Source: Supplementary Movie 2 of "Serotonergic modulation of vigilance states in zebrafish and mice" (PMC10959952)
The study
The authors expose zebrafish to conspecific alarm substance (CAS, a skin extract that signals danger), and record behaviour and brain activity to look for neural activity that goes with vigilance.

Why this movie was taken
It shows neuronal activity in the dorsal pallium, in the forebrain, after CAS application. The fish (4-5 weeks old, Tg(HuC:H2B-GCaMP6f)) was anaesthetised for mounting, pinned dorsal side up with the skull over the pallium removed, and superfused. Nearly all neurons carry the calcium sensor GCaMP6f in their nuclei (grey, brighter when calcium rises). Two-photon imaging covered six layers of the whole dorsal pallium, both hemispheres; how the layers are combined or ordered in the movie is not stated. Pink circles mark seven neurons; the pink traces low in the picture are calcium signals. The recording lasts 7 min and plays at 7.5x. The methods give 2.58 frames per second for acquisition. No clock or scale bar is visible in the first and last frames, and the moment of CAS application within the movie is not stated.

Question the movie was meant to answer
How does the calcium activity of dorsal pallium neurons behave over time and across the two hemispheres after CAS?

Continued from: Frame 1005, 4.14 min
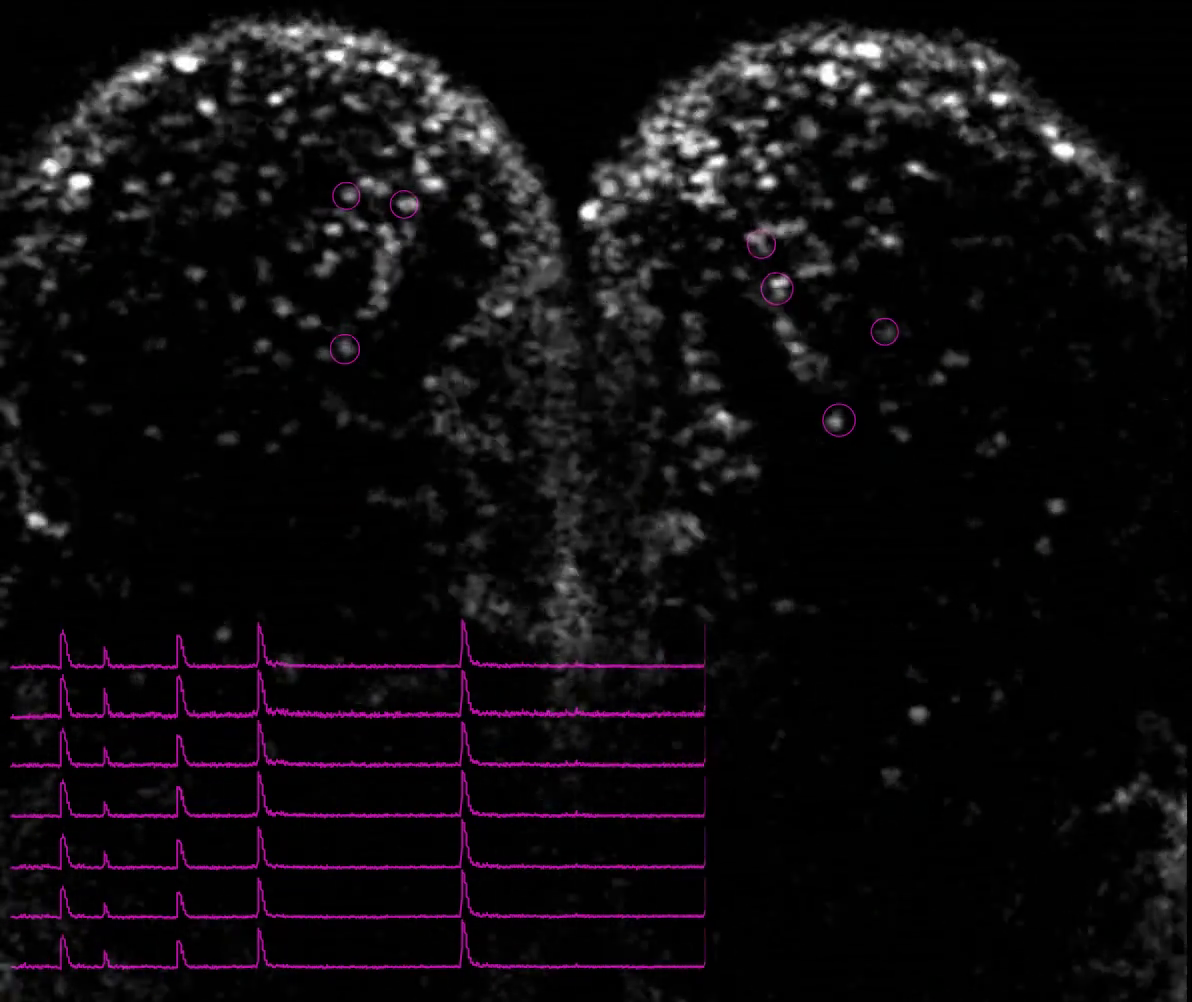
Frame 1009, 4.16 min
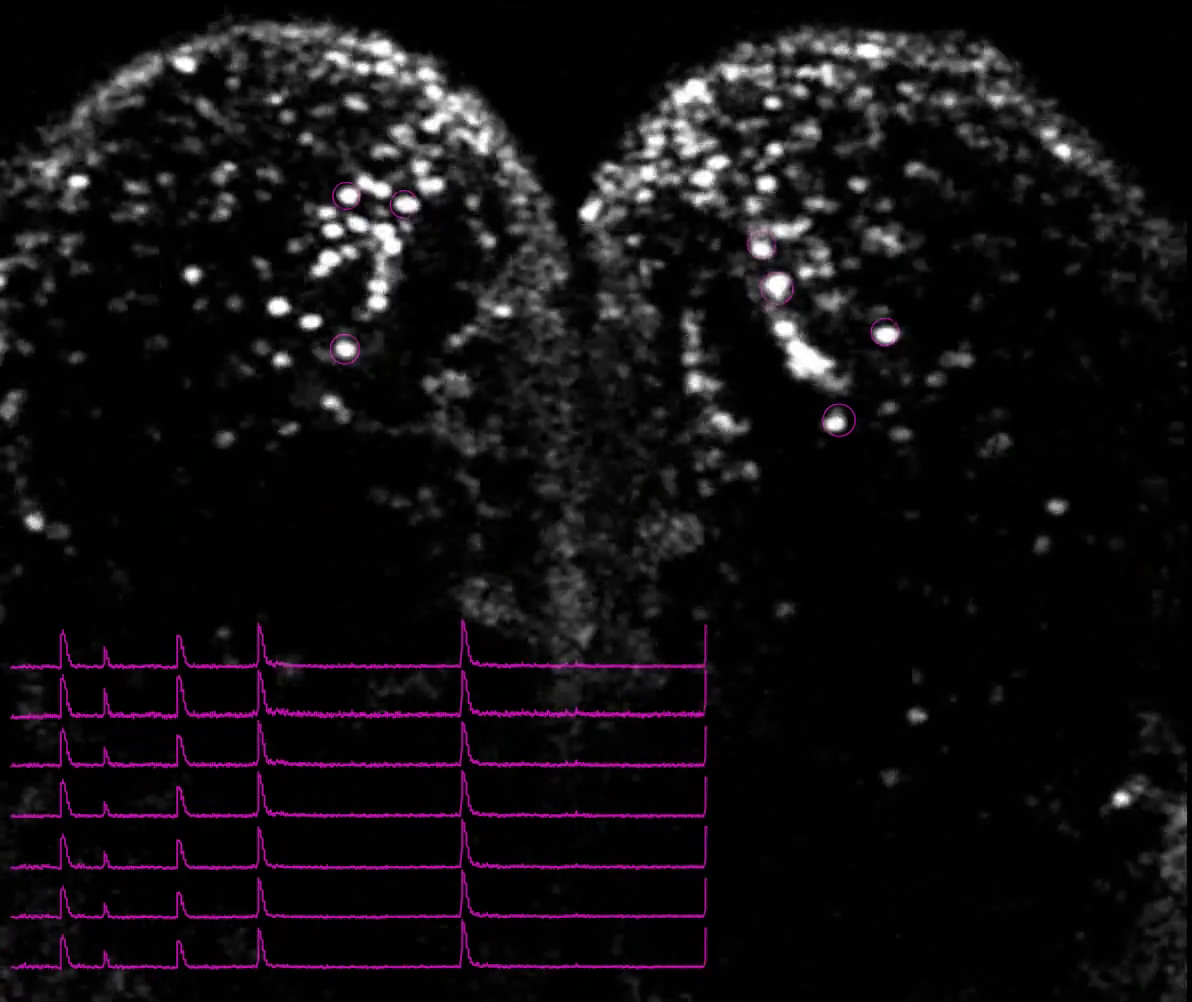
The sixth burst reaches full strength in both hemispheres within about a second of its first faint upstroke. All seven circled neurons go from moderate to very bright, and so do the arc and scattered lateral cells on the three-cell side and the string and midline column on the four-cell side, so nearly the same assembly ignites again. Such fast, bilateral recruitment again fits recurrent excitation with a shared trigger or commissural coupling.

The traces have climbed to about the height of the fourth burst, slightly below the fifth, and may still be rising. The burst also spreads to fewer neurons than the fifth, mostly among the scattered cells. If it stops here, the longer 85 s pause has not bought a larger burst, which would fit recovery that saturates after roughly 30 s or a trigger of varying strength.

Lateral rim neurons, which flared with the first upstroke, start to subside on both sides as the ensemble reaches full strength, while some medial rim cells keep brightening. This order, rim flare first and rim decline as the ensemble peaks, has recurred at several bursts. Nuclei scarcely move and deep lateral neurons hold steady, so it is probably neural; whether inhibition causes the decline remains a guess.

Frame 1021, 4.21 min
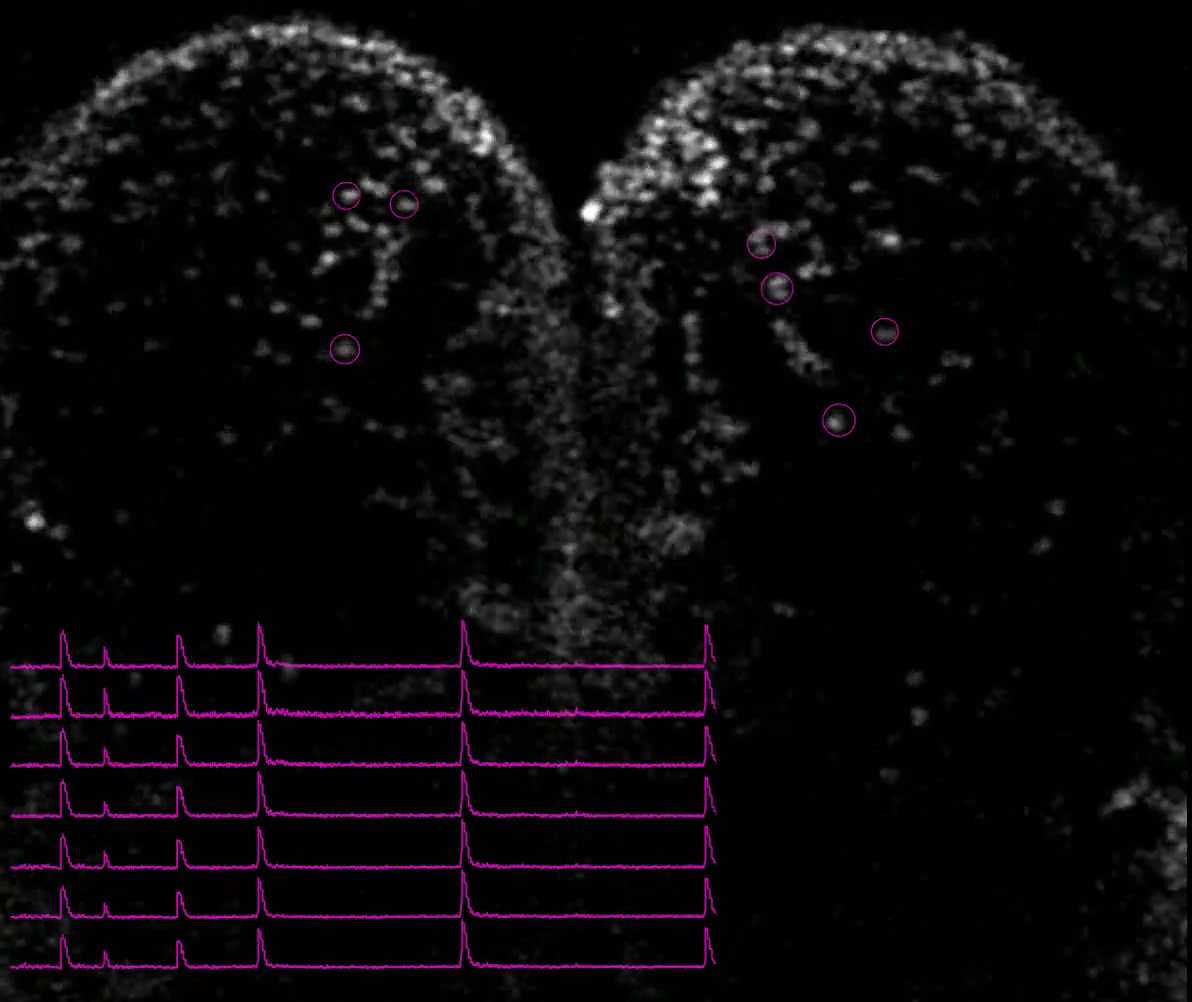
The sixth burst is ending in both hemispheres: the circled neurons fade from their peak to faint within about 3 s, and all seven traces drop together towards baseline. The traces rose no further, so the peak roughly matches the fourth burst and stays slightly below the fifth. The 85 s pause therefore did not buy a larger burst, which supports recovery that saturates, although varying trigger strength could also do this.

The arc, string and midline column fade too, as calcium clears after brief firing. The order differs slightly from the fourth burst: on the four-cell side, the uppermost circled cell now dims early while the one just below lingers. The stagger is thus not fixed for each cell.

Outer-rim neurons dim or stay subdued rather than rebounding, again giving no support for release from inhibition. One uncircled neuron lateral to the upper pair stands out as the ensemble fades, so it probably has different timing. The medial tip cell stays bright, arguing against general signal loss.

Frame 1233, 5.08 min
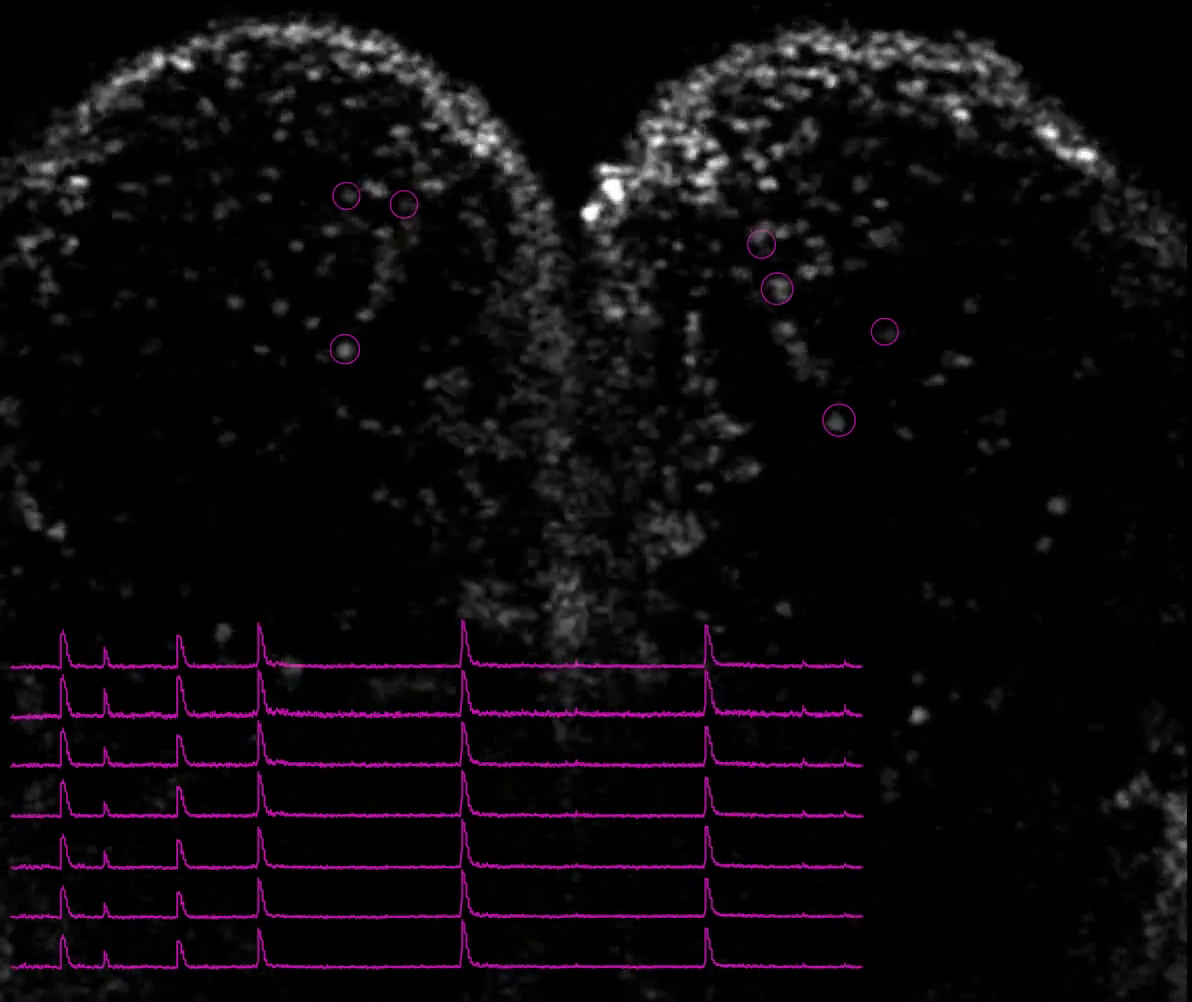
The circled ensemble returns to baseline within several seconds of its sixth burst and then shows two weak events that do not ignite it. Tiny ripples rise together in the traces about 35 and 50 s after ignition, clearest in the upper three. In the tissue they are local: the upper circled pair on the three-cell side and a few neighbours brighten slightly, while the circled cells opposite and the lowest cell on that side show nothing beyond flicker. A small cluster on one side was probably weakly excited without recruiting the rest, as expected of a network with a threshold. Because bursts followed gaps of 15 to 30 s early on, the trigger or excitability has probably changed, rather than recovery being incomplete.

At the medial tip, a neuron beside the constantly bright one lights up about 25 s after ignition, within a couple of seconds, and stays bright for the remaining 30 s. If this is the cell that faded earlier, its reversibility argues against fixed high expression and suggests sustained activity outside the ensemble. Lateral rim neurons sink below their usual level for several seconds after the burst, then become active again on both sides.

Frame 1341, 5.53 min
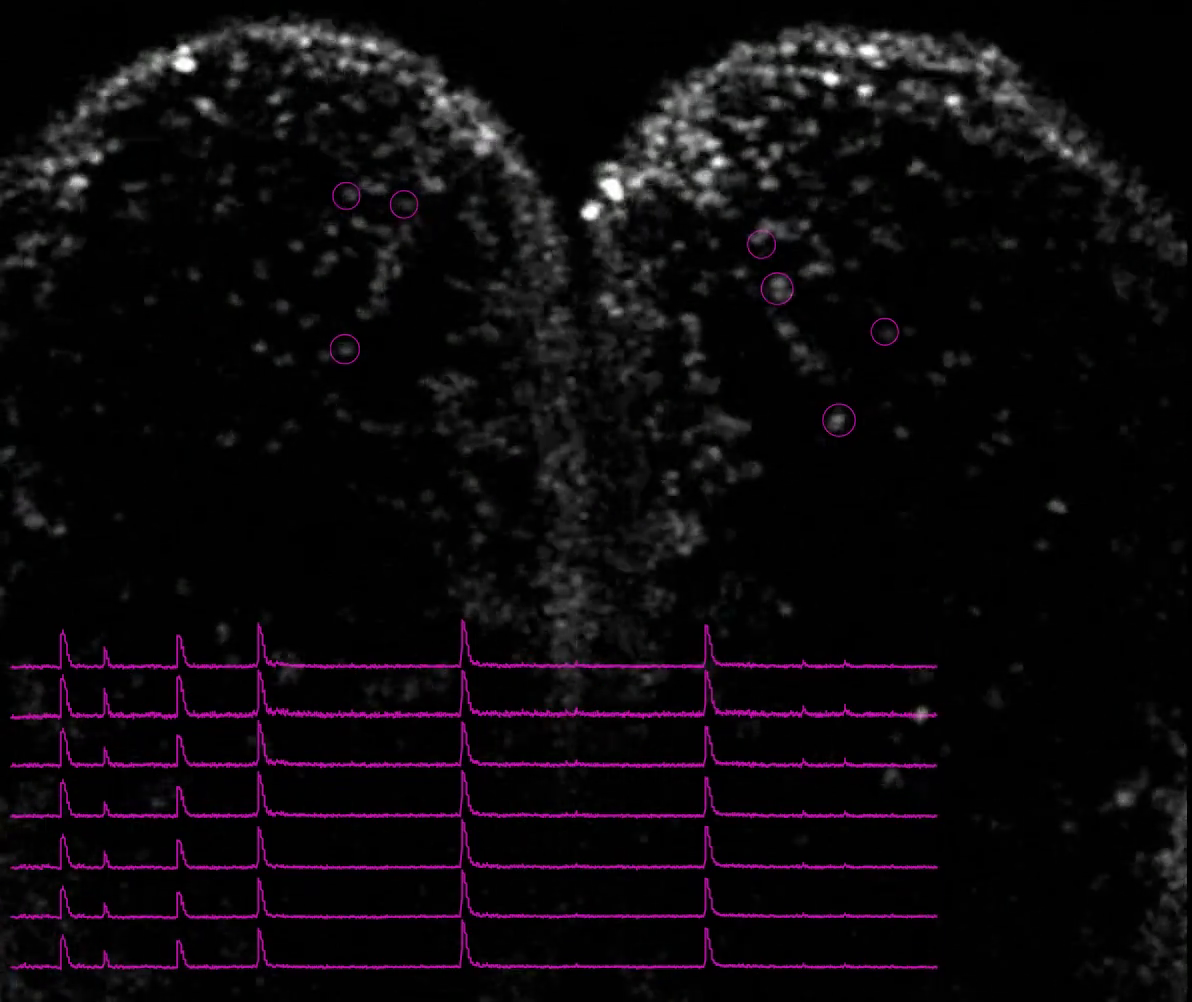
The circled ensemble stays silent in both hemispheres, and its pause since the sixth burst now lasts about 80 s, rivalling the longest so far. All seven traces are flat, and no further ripple follows the two weak ones, so those local events did not build toward a burst. Early bursts came within 30 s of each other but later gaps are 70 s or more, so the trigger or the network's excitability has probably declined, although few bursts support this trend.

Rim neurons keep changing over seconds. Lateral cells on both sides fade within about 10 s, and a different set is bright by the end: one neuron on the three-cell side and several on the four-cell side. The paired medial tip cells both stay bright throughout, extending the second cell's elevated calcium to almost a minute, which could be sustained firing or slow, abnormal calcium handling.

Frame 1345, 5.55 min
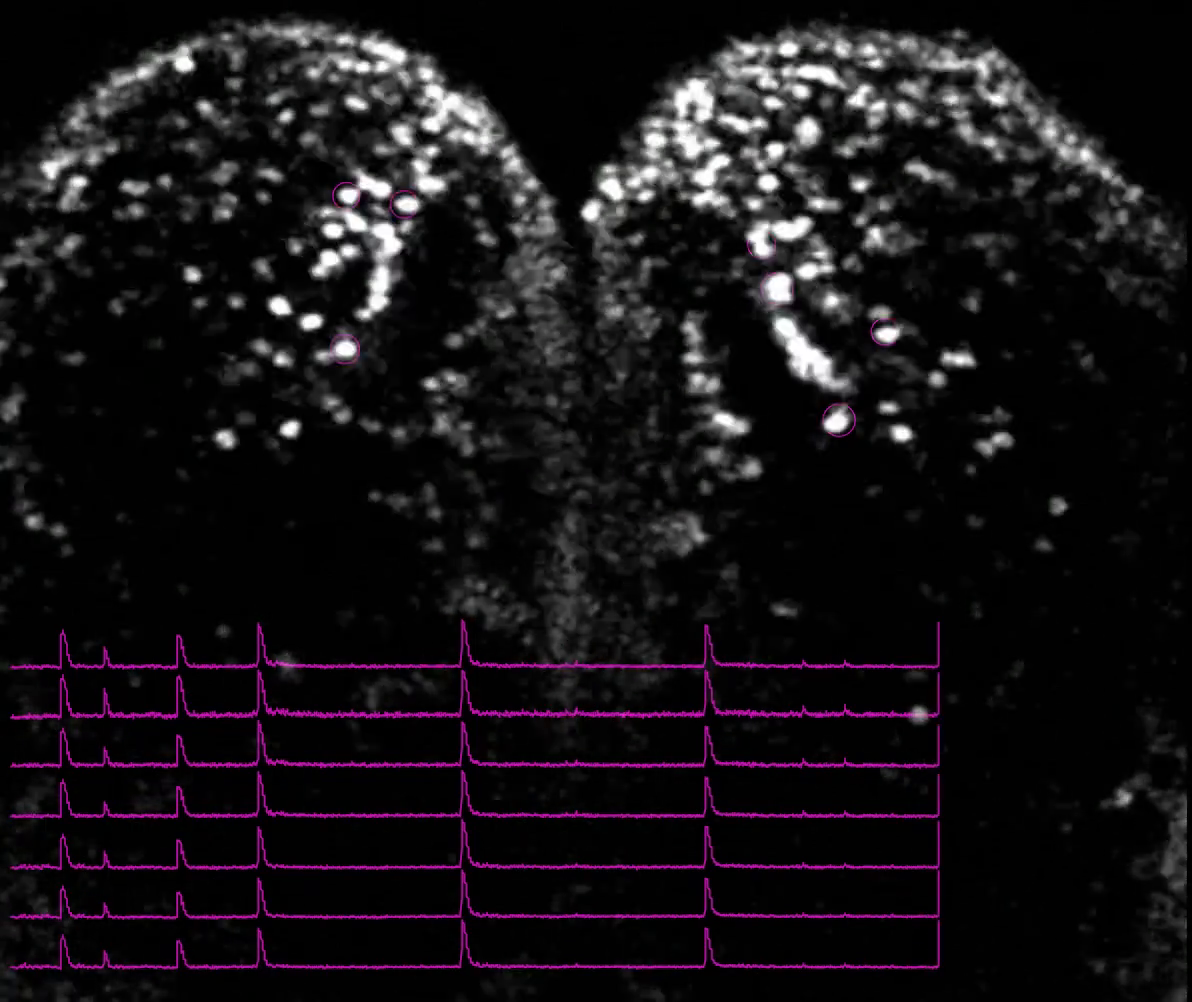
The ensemble ignites for a seventh time, about 80 s after the sixth burst, and recruits both hemispheres within about a second. All seven circled neurons go from near-dark to very bright, with no ramp in their traces beforehand. The arc, the string, the midline column, scattered deeper neurons and many cells between the rim and the circled pairs join them.

The traces already reach about the height of the fifth and sixth bursts, and the spread through the pallium is close to the fifth and clearly wider than the sixth. The core cells thus respond with repeatable size, while the number of recruited outer cells varies. This fits a threshold network whose recovery saturates, with a trigger or excitability that sets how far each burst spreads, and the two weak attempts left no lasting deficit. The last three gaps, about 70, 85 and 80 s, look more like a slower, steadier pace than the continuing decline I suggested.

Rim neurons on both sides flare strongly as the ensemble ignites, from a level near their usual one just before, so rim and ensemble probably share a trigger here.

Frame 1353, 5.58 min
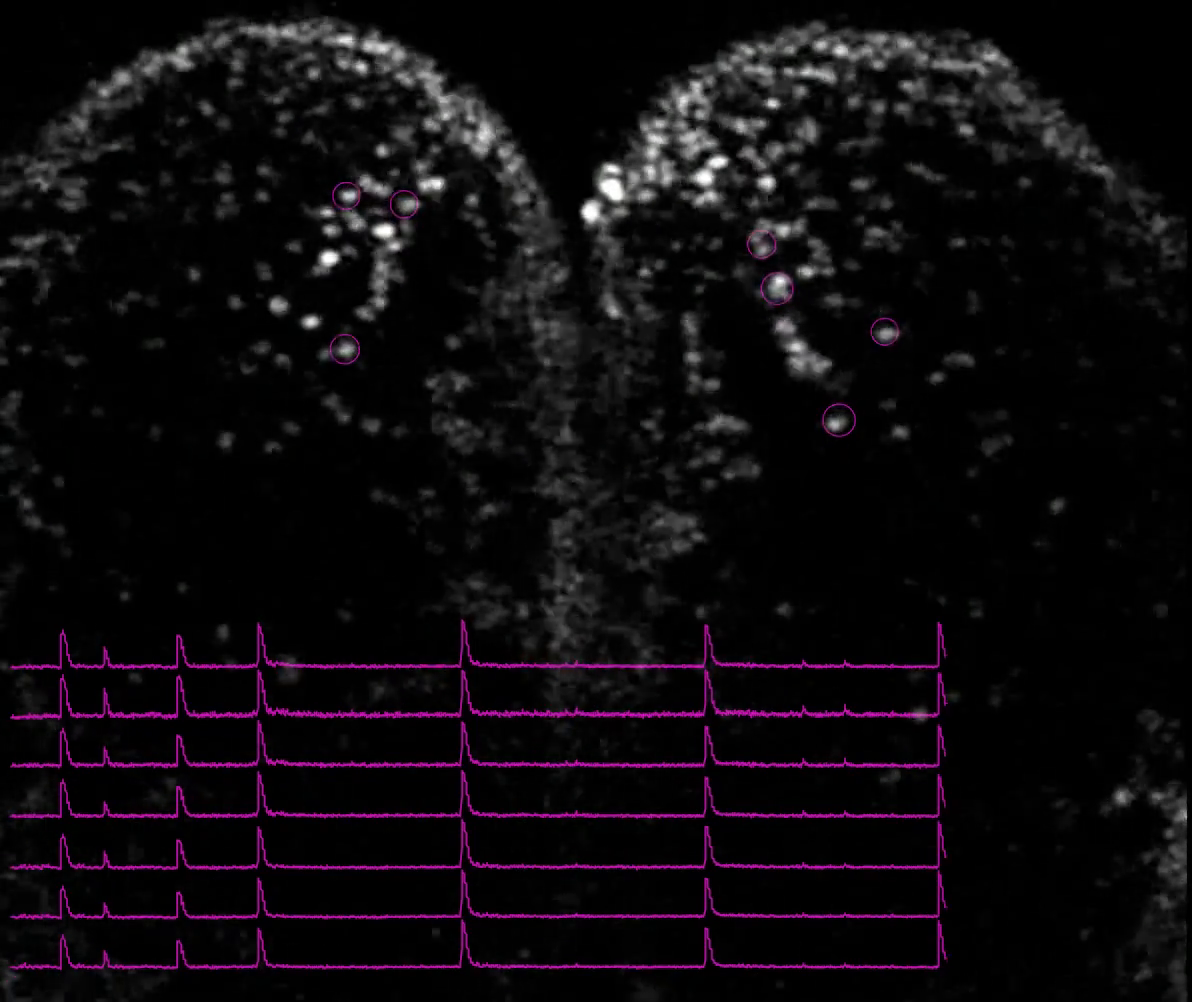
The seventh burst is ending in both hemispheres, with all seven circled neurons falling together from very bright to moderate or faint within about 2 s. The traces have dropped most of the way to baseline without exceeding the fifth and sixth peaks, so strong firing probably stopped soon after ignition and left calcium to clear. This fits a brief, self-limiting event.

Scattered deeper neurons and the midline column dim first, while the string and arc outlast them. On the four-cell side, the uppermost circled cell again fades before the one just below, as in the sixth burst, so cells may differ somewhat consistently in firing or clearance. Several uncircled arc cells now outshine the circled pair above them, so my suggestion that the circled cells form the strongly driven core was too narrow.

Lateral rim neurons stay dim rather than rebounding. The medial tip cells remain bright, arguing against general signal loss.

